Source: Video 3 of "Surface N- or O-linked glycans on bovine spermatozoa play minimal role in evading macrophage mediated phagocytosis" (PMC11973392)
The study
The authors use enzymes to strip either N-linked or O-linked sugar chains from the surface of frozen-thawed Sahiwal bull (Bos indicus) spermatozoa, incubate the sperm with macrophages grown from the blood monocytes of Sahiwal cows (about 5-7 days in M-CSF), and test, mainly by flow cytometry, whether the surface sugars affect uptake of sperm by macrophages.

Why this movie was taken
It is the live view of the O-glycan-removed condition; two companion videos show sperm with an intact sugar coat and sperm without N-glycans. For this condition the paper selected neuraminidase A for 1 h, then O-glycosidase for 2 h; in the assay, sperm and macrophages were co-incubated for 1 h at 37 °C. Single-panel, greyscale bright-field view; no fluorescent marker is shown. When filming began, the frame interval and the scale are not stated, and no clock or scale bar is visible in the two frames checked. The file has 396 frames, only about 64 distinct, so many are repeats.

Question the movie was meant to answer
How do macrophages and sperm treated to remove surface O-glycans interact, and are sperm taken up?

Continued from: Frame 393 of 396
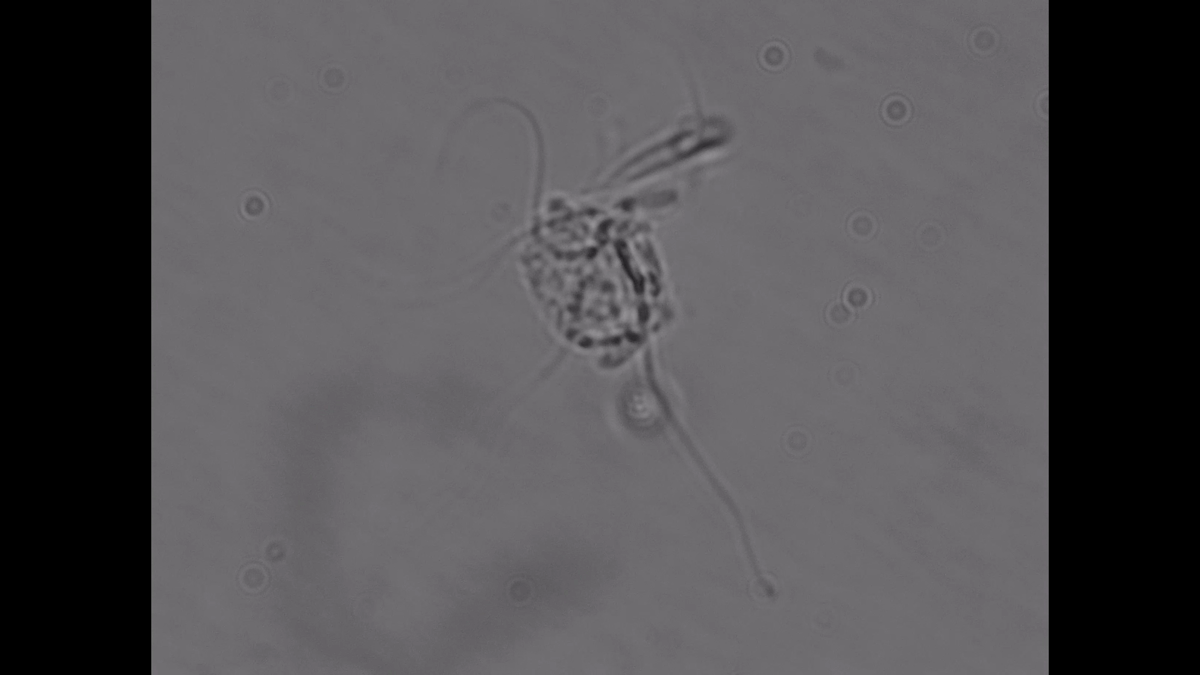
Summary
Macrophages bind targets through surface receptors, then wrap actin-driven membrane around them and seal them into phagosomes. This macrophage already holds several O-glycan-stripped sperm at frame 1, and it still holds them at frame 393. Between those frames its granules regroup repeatedly (clearly by frame 81), consistent with vesicle traffic, although passive jiggling and small depth changes may contribute. An oval beneath its upper margin gains a clearer granule border by frame 285 and keeps it.

The held sperm rock or tilt without advancing. The outermost group blurs and sharpens by frames 36-45 and again by 285-311, and the flank tails fade by 356 and return by 382. A free sperm passes the flank between frames 81 and 125 without being captured. As it passes, the macrophage and its held sperm turn together by about 1.3 degrees about the upper margin, then return by about frame 190. The long strand is carried along without net shortening. A second free sperm crosses far from the cell four times (about frames 28-58, 143-164, 249-276 and 356-391), on nearly the same arc, and is best explained as one sperm swimming in circles.

Times are frame numbers because the frame interval is unknown. Repeated frames make apparent pauses unreliable. If the free sperm swim at ordinary sperm speeds, the whole movie probably covers only seconds to tens of seconds.

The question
The movie answers the question partly. It clearly shows lasting contact: several sperm stay attached from frame 1 through frame 393, and their free parts move while their bases stay held. It does not show uptake. No phagocytic cup forms, no held sperm advances and no phagosome is seen to seal. If the movie is as short as the swimmers suggest, this says little about whether uptake follows, since engulfing a large target usually takes minutes. The dark rod in line with the long strand may be a sperm partly engulfed before filming, but frames 1, 152, 285 and 393 cannot separate this from a sperm lying over or under the cell. One macrophage cannot show whether O-glycan removal raised or lowered binding or uptake; the companion videos also show macrophages with several attached sperm, so attachment is not special to this condition. In buffalo, removing sperm O-glycans raised uptake by neutrophils (PMC7483552), but that is a different phagocyte.

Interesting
First, the arch and flank tails meet the cell near the granule-bordered oval, and no heads are visible outside it there (frames 285, 393). The oval is about as long as a bull head but looks broader, so it could be a sperm head, a nucleus or a vacuole; head-first binding or uptake is possible, with low confidence. DNA dye, a membrane label and confocal sections would distinguish these.

Second, the dark rod and long strand turn with the cell almost as one body (frames 99-152), yet the strand does not shorten. Uptake of a long sperm may stall at the tail, or the sperm may only be firmly stuck to the surface; confidence is low to moderate. Inside-outside staining, a pH-sensitive sperm label and actin imaging could decide.

Third, two free sperm move through the field, one of them almost certainly swimming, while the held sperm show little movement. Macrophages may retain immotile or damaged sperm more readily, or holding may itself still them; neither swimmer is seen to touch the cell, so confidence is low. Viability-sorted or deliberately immobilised sperm, compared with and without O-glycans, would test this.

